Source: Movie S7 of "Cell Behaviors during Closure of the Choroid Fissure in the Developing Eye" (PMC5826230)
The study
The authors use confocal imaging of living zebrafish embryos to study how the choroid fissure, a transient opening in the ventral eye, closes. They also transplant optic vesicles from donor embryos under the skin over the yolk of stage-matched hosts, to ask what the tissue surrounding the eye (periocular mesenchyme, partly derived from neural crest) contributes.

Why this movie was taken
It follows one transplanted optic vesicle to examine the neural crest around it. Transplanted donor tissue carries membrane RFP (red, from injected RNA). Green is the Tg(sox10:GFP) transgene, labelling neural crest cells; the methods describe both donors and hosts as carrying it, so colour alone may not tell the origin of a green cell. The olfactory placode, to the left, was transplanted too. Single panel; each frame is a Z projection covering 20 µm, 15 min apart, over 12 h from 20 to 32 hours post-fertilization. No clock or scale bar is visible in the two frames supplied.

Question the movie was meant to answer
How many sox10:GFP cells are present around the transplanted optic vesicle, where are they, and does this change over time?

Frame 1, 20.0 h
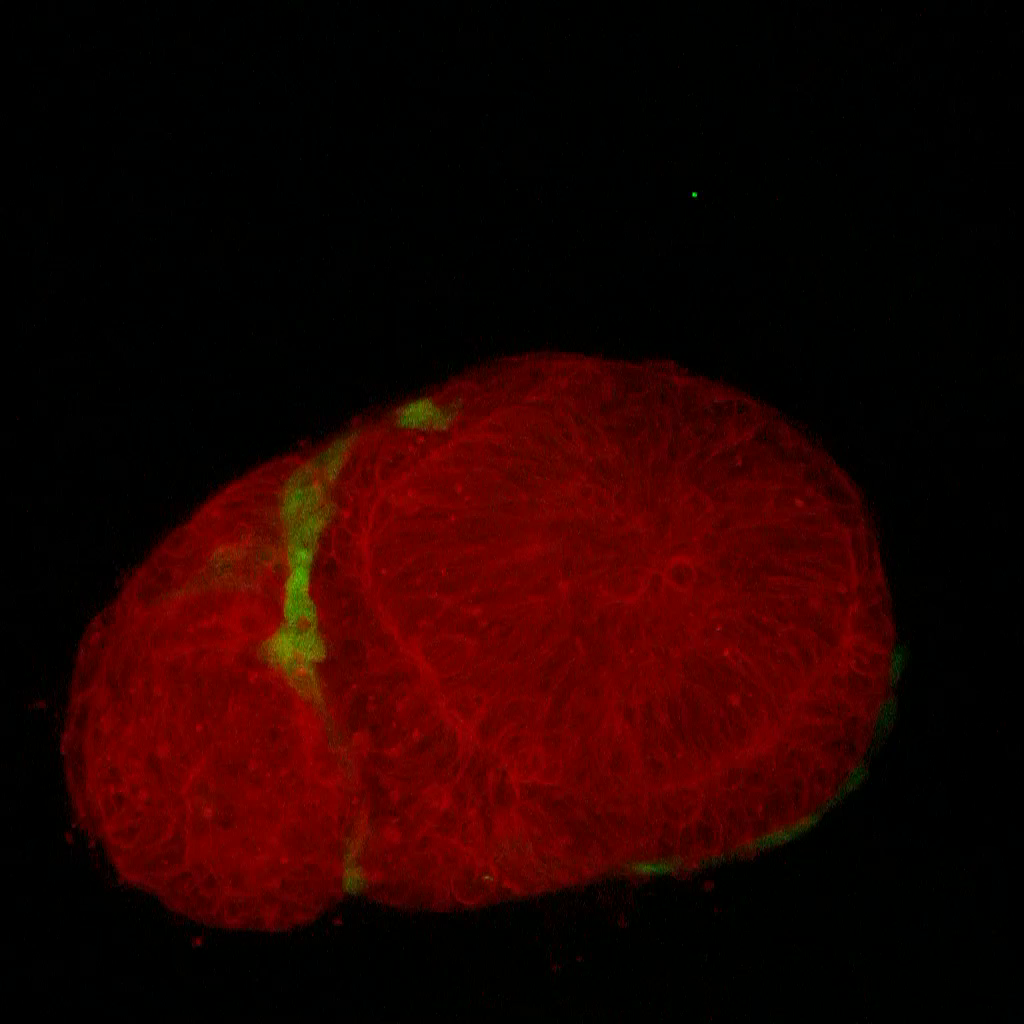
The transplanted optic vesicle has survived under the host skin and kept its epithelial organisation, but few neural crest cells accompany it. Membrane RFP outlines elongated neuroepithelial cells arranged radially within a smooth boundary. The co-transplanted olfactory placode forms a separate, rounded mass beside it.

In a zebrafish embryo of about this age, the vesicle folds into a cup, with the choroid fissure forming along its ventral side. Crest and mesodermal cells migrate around the eye as periocular mesenchyme, and some enter the fissure, where they and the early vasculature are thought to help its margins meet and fuse. Moving the vesicle over the yolk takes it away from most of that tissue, so the graft asks how much of its development needs those neighbours. No fissure can be identified here yet.

The sox10:GFP cells form a nearly continuous strand in the cleft between eye and placode, with a small cluster at the adjacent eye margin and thin, flattened cells along the far rim. The cleft probably offers them a matrix-lined path between two epithelia. They may have come along with the graft or moved in from the host; RFP overlap in a projection cannot settle which. The movie will show whether they multiply or spread.

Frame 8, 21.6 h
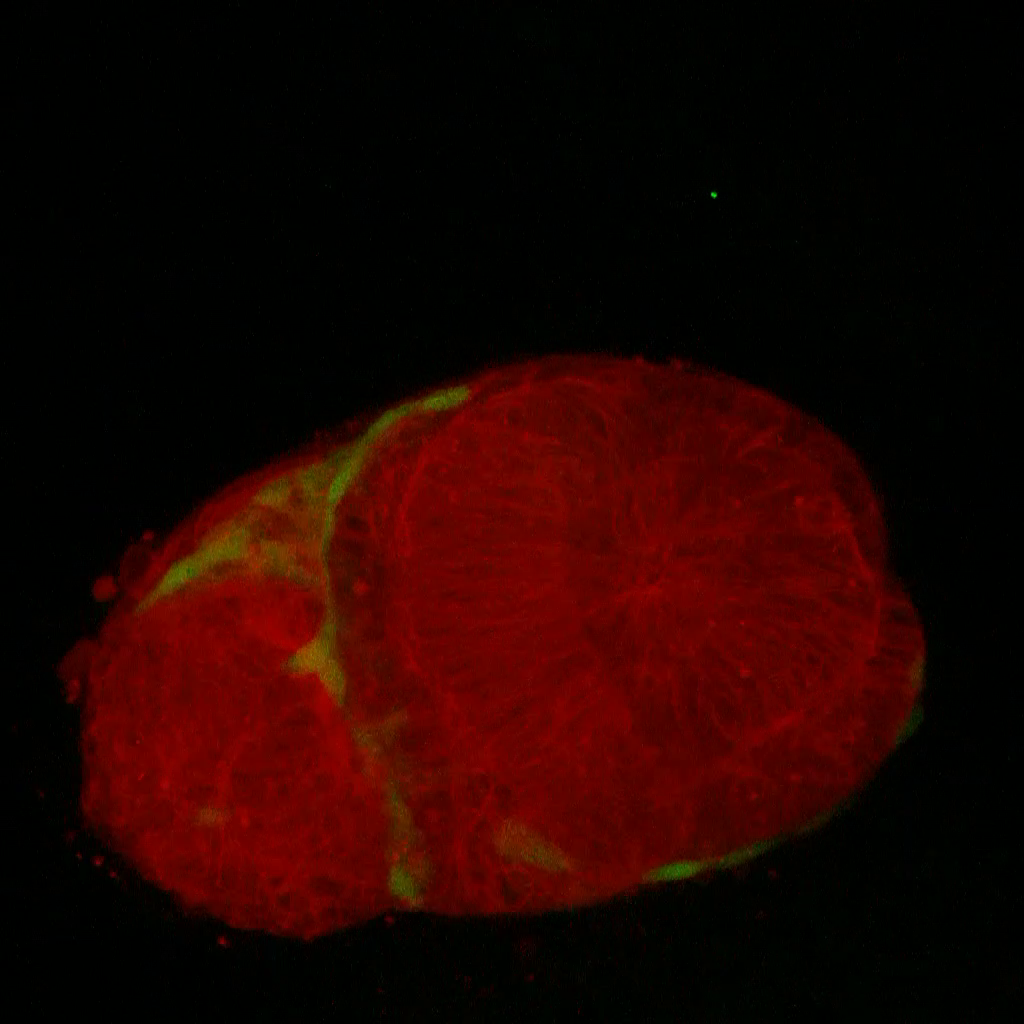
The neural crest cells are changing from a compact strand into a thin, branching network that follows the graft's tissue boundaries. In the upper cleft, the thick sox10:GFP column has drawn out into a fine thread ending in a triangular cell body wedged against the placode. The cluster at the eye margin has stretched and joined this strand, while GFP-positive cells now cap the placode, and the lower cleft is more continuously occupied. This fits crest cells crawling by protrusions along the matrix between epithelia, probably held apart by contact repulsion.

A separate patch appeared early near the eye's lower margin and then elongated. It may have migrated in or risen from deeper tissue, since the 20 µm projection misses cells outside it. Greater coverage therefore mostly reflects spreading and perhaps arrival; no division is evident. The flattened far-rim cells remain sparse, and the eye stays radially organised, with no fissure identifiable.

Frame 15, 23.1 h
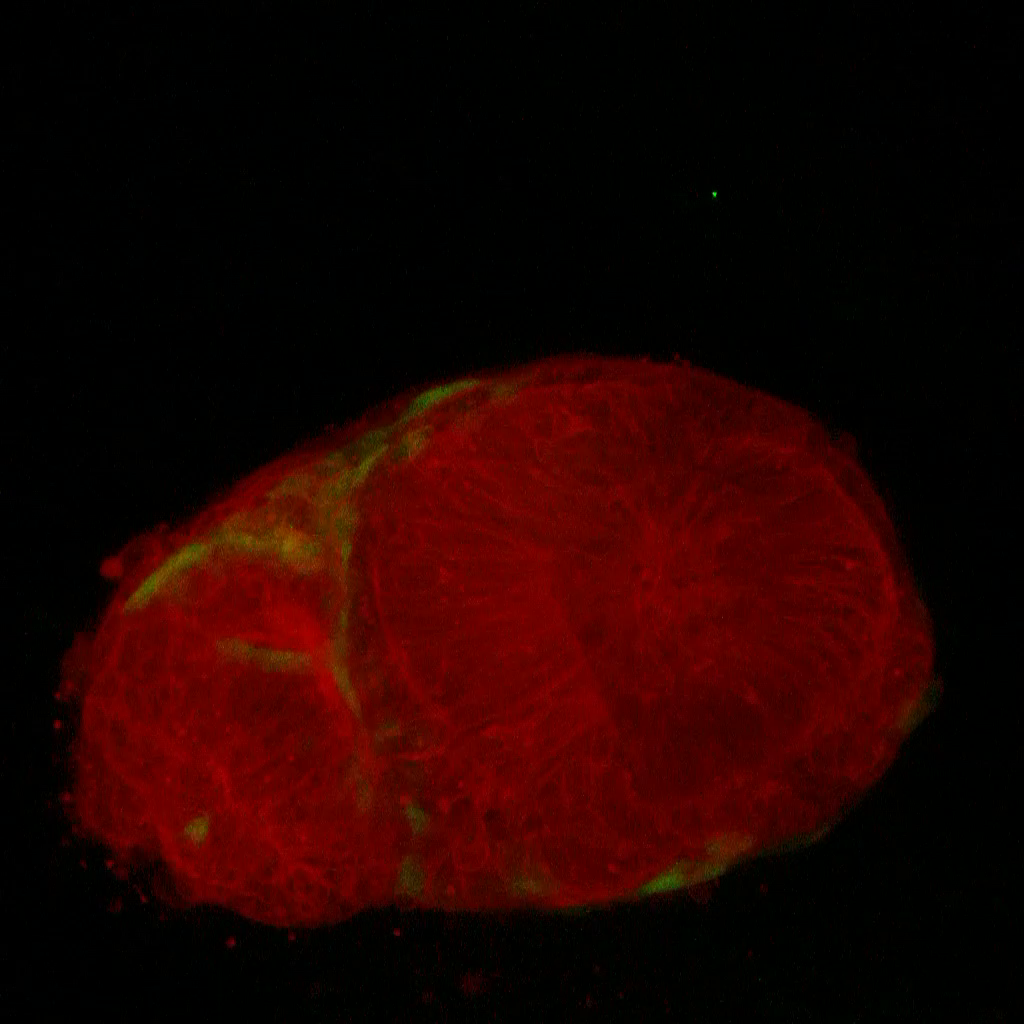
The crest cells are still rearranging rather than clearly multiplying, and one has begun to push into the placode. The triangular sox10:GFP cell in the cleft first sent out a short point, then lengthened it over about an hour into a straight process reaching well inside the placodal mass. It runs beside a band of strong membrane RFP, so it probably follows a seam between cell groups. Its link to the cell body now looks thin, so it could instead be a second cell moving inward.

A separate, isolated GFP-positive cell near the placode's outer side, barely detectable at 20.9 h, has brightened about threefold almost in place. It is probably switching on the transgene or rising into the projection rather than migrating in from the cleft.

The continuous occupation of the lower cleft was temporary: that strand has separated into dimmer, isolated patches. The patch near the eye's lower margin has flattened against the rim, while cells at the upper cleft reach a little farther along the eye. Most of the eye's circumference still lacks crest cells. A curved inner face is starting to show within the radial neuroepithelium, but no fissure is identifiable.

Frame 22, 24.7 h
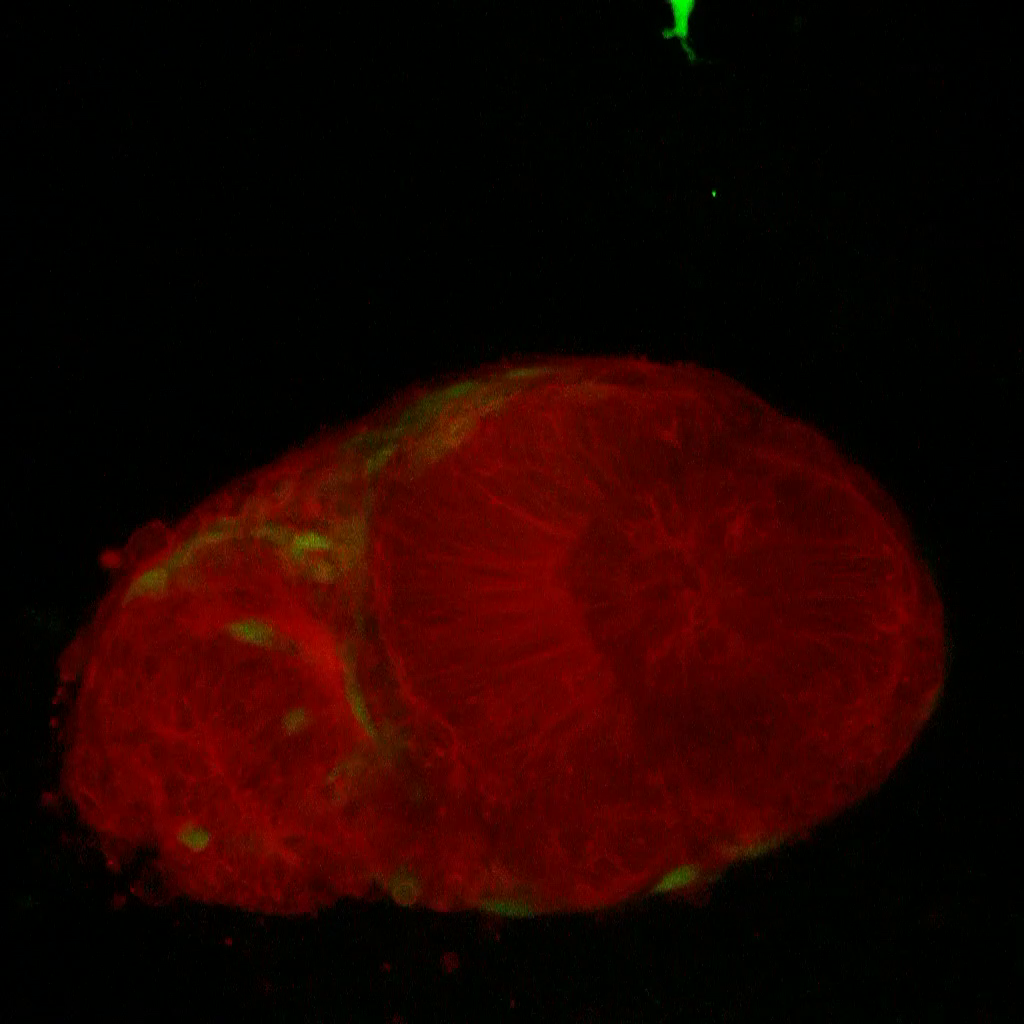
The crest cells around the graft are still redistributing, while a probable host crest cell has begun to approach it. This newcomer entered from outside during the last half hour and extends branched processes toward the graft. Its sox10:GFP is far brighter than in the graft's cells and it shows no membrane RFP, so it is probably migrating host crest, perhaps a pigment-cell precursor.

Inside the placode, the long process has condensed into a compact, spindle-shaped body largely separate from the cleft strand. This favours the earlier alternative of a second cell moving inward. Another isolated GFP-positive cell has appeared deeper in the placode; it may have moved into the projection or switched on sox10, as some olfactory cells are reported to do.

Crest cells have spread farther along the eye's upper margin, while the lower cleft has thinned to faint patches. I see no clear division. The eye's radial cells now border a better-defined, curved inner face, possibly early cup shaping or a shift in depth, but no fissure is identifiable.

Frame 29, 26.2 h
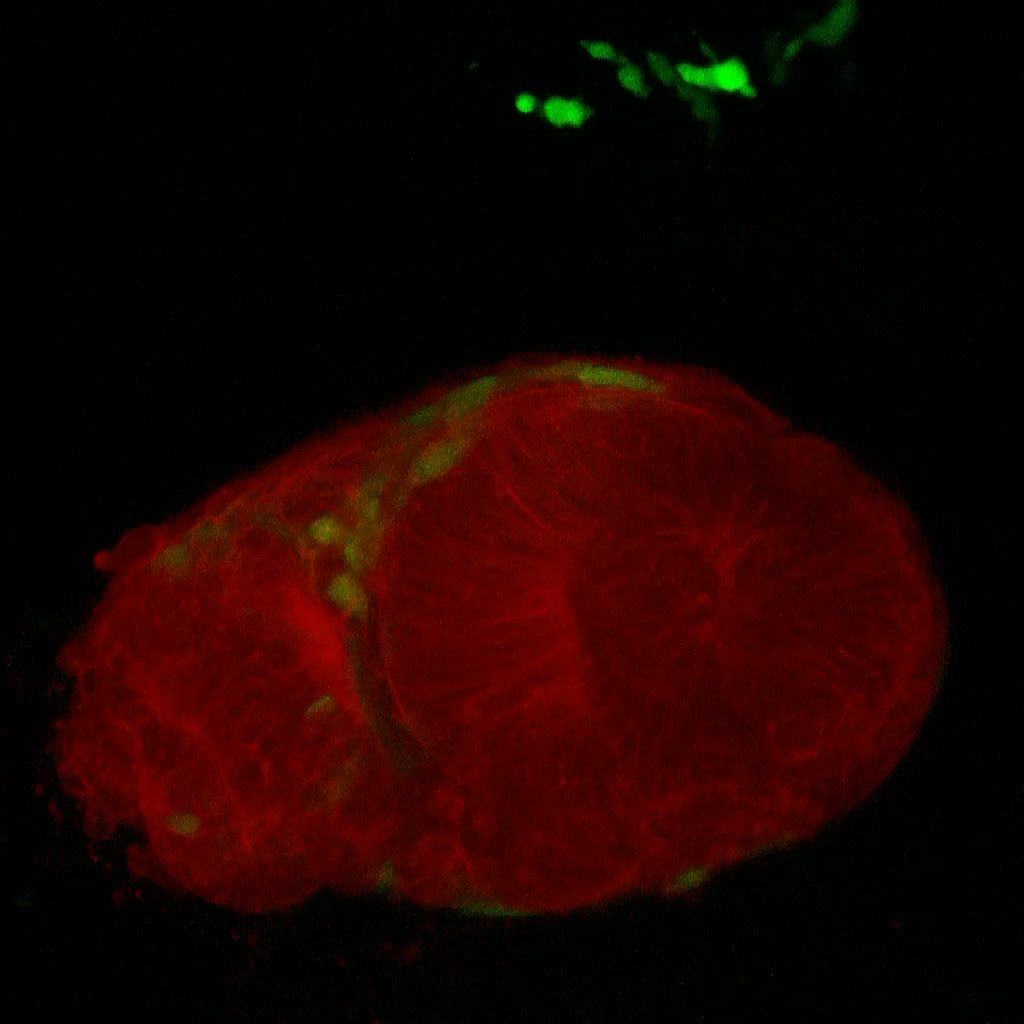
More crest cells have arrived in the surrounding host tissue, but they have not reached the graft. The single branched cell has been joined by several intensely sox10:GFP-positive bodies, which lie in a loose, staggered row. They have advanced only modestly toward the eye, so nothing yet shows attraction to it. A small round body now sits beside the leading cell and could be a daughter, a fragment or another cell.

In the upper cleft, crest cells first gathered into a compact mass, then resolved into rounded bodies strung along the eye-placode boundary. They probably shortened their processes and then moved apart; division is possible but I cannot see one. The thread below has faded, leaving a dim gap. A flattened cell has extended farther over the eye's upper margin.

The spindle-shaped placodal cell faded without advancing, so its inward migration remains unproven. The eye's inner face is sharper, but no fissure is identifiable.

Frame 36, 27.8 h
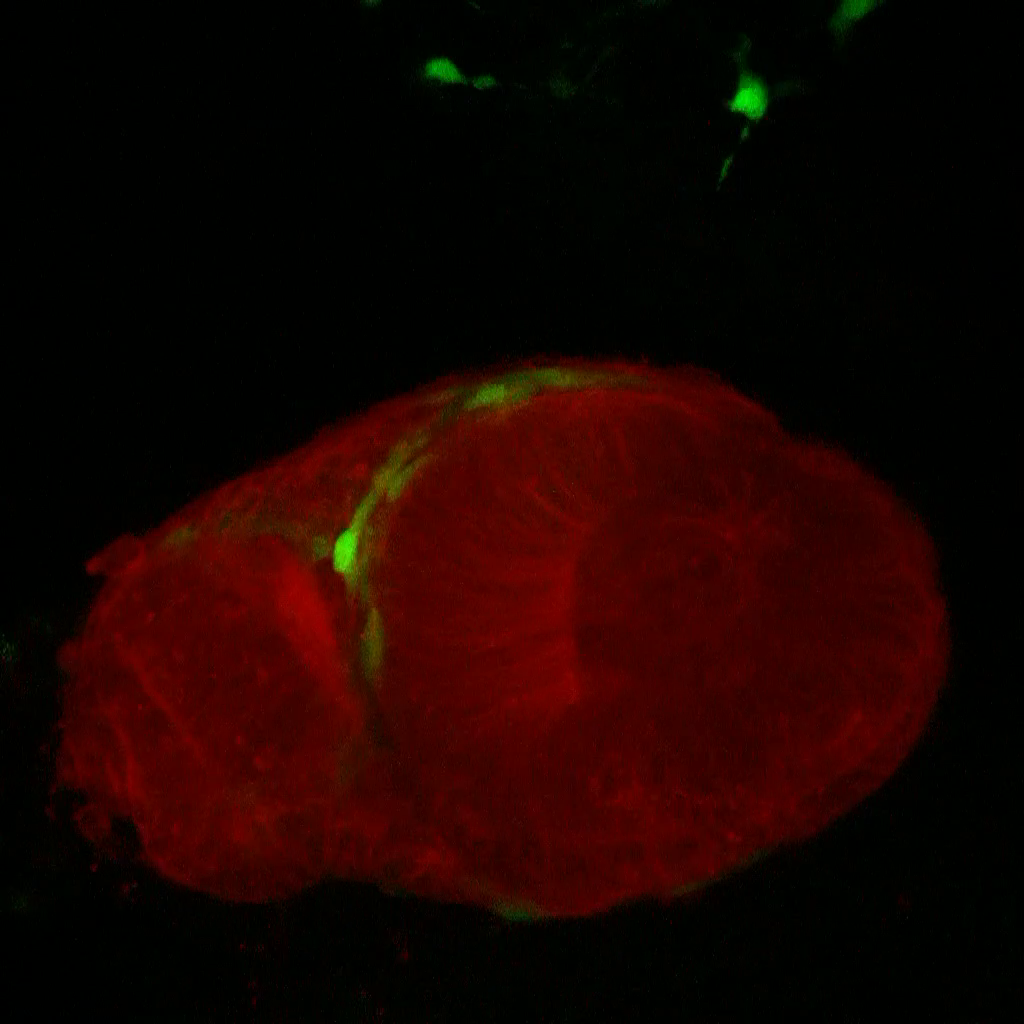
A strongly sox10:GFP-positive cell now occupies the eye-placode cleft, more likely one already in the graft than a host arrival. It emerged where the lower of the rounded cells had been: peak GFP there nearly doubled between 26.7 and 27.1 h with almost no change of position. The cell then stretched along the cleft, shortened and shifted upward. The rounded cell may have raised its GFP, or a brighter cell may have risen from another depth at the same spot. Its host-like brightness does not settle its origin, and I saw no cell cross the gap. The two remaining isolated placodal cells faded over the same half hour, so a focal shift may have contributed.

The rounded cells above it have elongated into a slender file along the eye, consistent with crawling between epithelia, while a dimmer one occupies the upper part of the former gap below. Coverage of the upper margin has not clearly grown.

Outside, the leading host cell extended a long process graftward, then disappeared; another now extends one. The small body beside that leader was gone within 15 minutes, so a daughter is less likely. Inside the eye's curved inner face a rounded outline, probably lens, has become clear; no fissure is identifiable.

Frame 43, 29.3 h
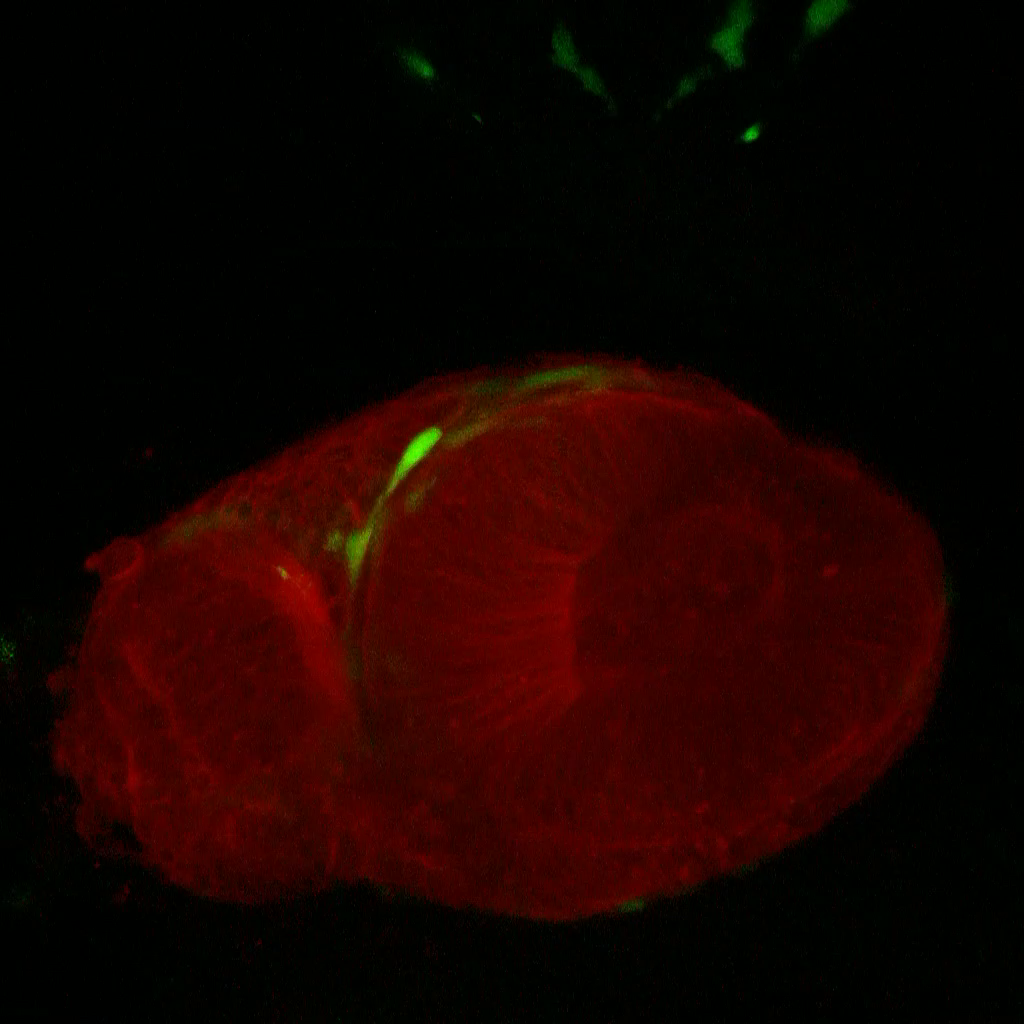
The crest cells are climbing out of the eye-placode cleft and gathering along the eye's upper margin, a shift in position more than in number. The intensely sox10:GFP-positive cell crawled up the cleft in the first half hour, lengthening as it went, then stalled. It now trails a long process back to a triangular cell in the cleft, probably using the matrix along the eye as its track. A second bright body appeared just ahead, rounded up and separated, then was lost within 15 minutes; division, or a neighbour passing through the projection, could explain it.

Between eye and placode, a dim rounded cell brightened about threefold without travelling, peaked near 28.7 h and was gone by 29.1 h. It either raised its GFP and then left, or passed through the projection from another depth. Either way, intense GFP can arise within the graft without a cell visibly crossing to it.

Dimmer cells lower in the cleft also moved upward, leaving that stretch almost empty. Little GFP remains along the lower rim.

Several host crest cells now extend processes graftward, but their bodies have not advanced. The rounded, possibly lens-like outline persists inside the eye's inner face; no fissure is identifiable.

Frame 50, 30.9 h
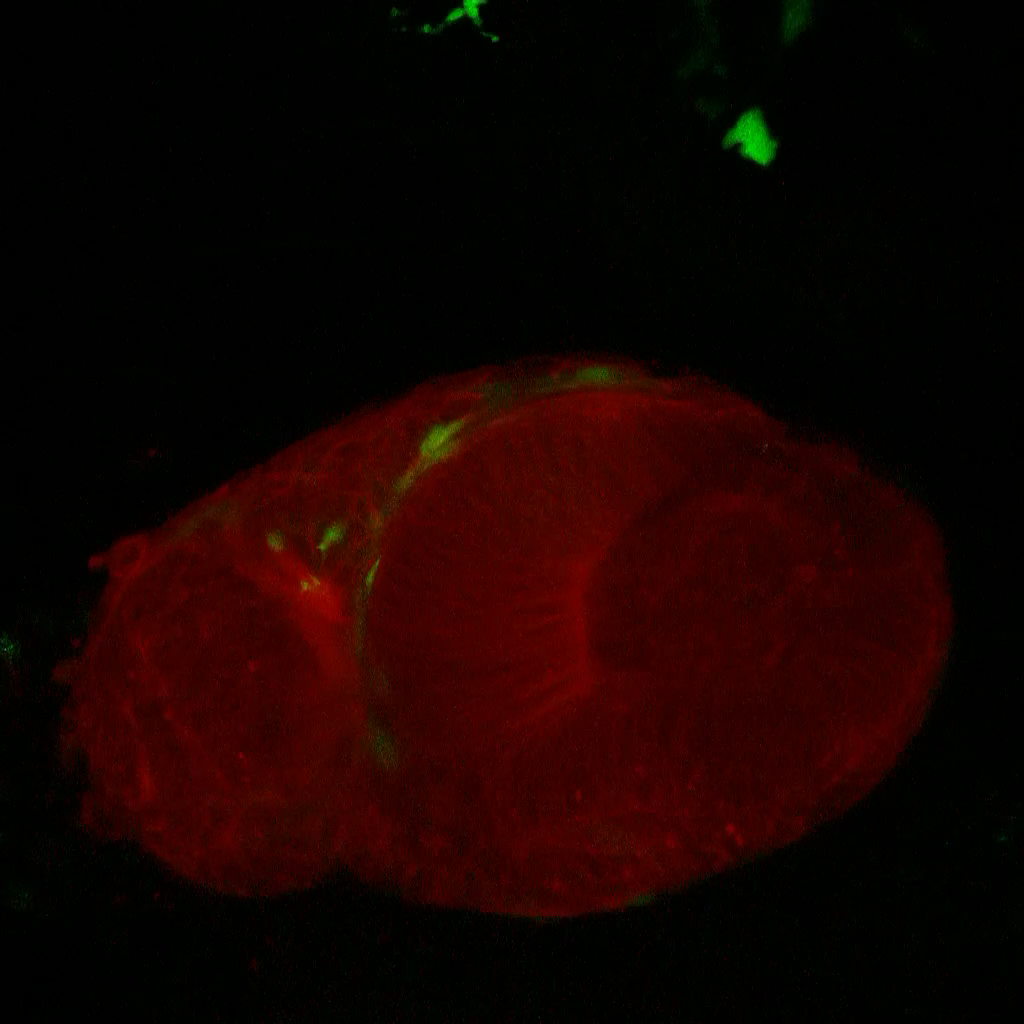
The crest cells are shuttling and changing places along the eye margin rather than steadily leaving the cleft. The intensely sox10:GFP-positive cell shortened, backed down the cleft and apparently slid past the dimmer triangular cell behind it. By 30.2 h it lay below that neighbour with a forked lower end; it paused, then from about 30.7 h faded to a thin sliver, probably leaving the projection. The dimmer cell meanwhile elongated upward along the eye. The two passed rather than recoiling, so contact repulsion alone does not explain this reversal. A second bright cell appeared ahead on the upper margin, dimmed and brightened again, and by the end a dimmer body lay farther back toward the cleft.

Two small GFP-positive bodies now lie between eye and placode, and a dim patch has returned to the lower cleft, so coverage shifts without a clear gain or division.

Outside, a small bright body enlarged into an angular cell, extended processes, then withdrew them without approaching the graft. Some small bodies may therefore be parts of cells mostly out of view. The eye stays radial, with no fissure identifiable.

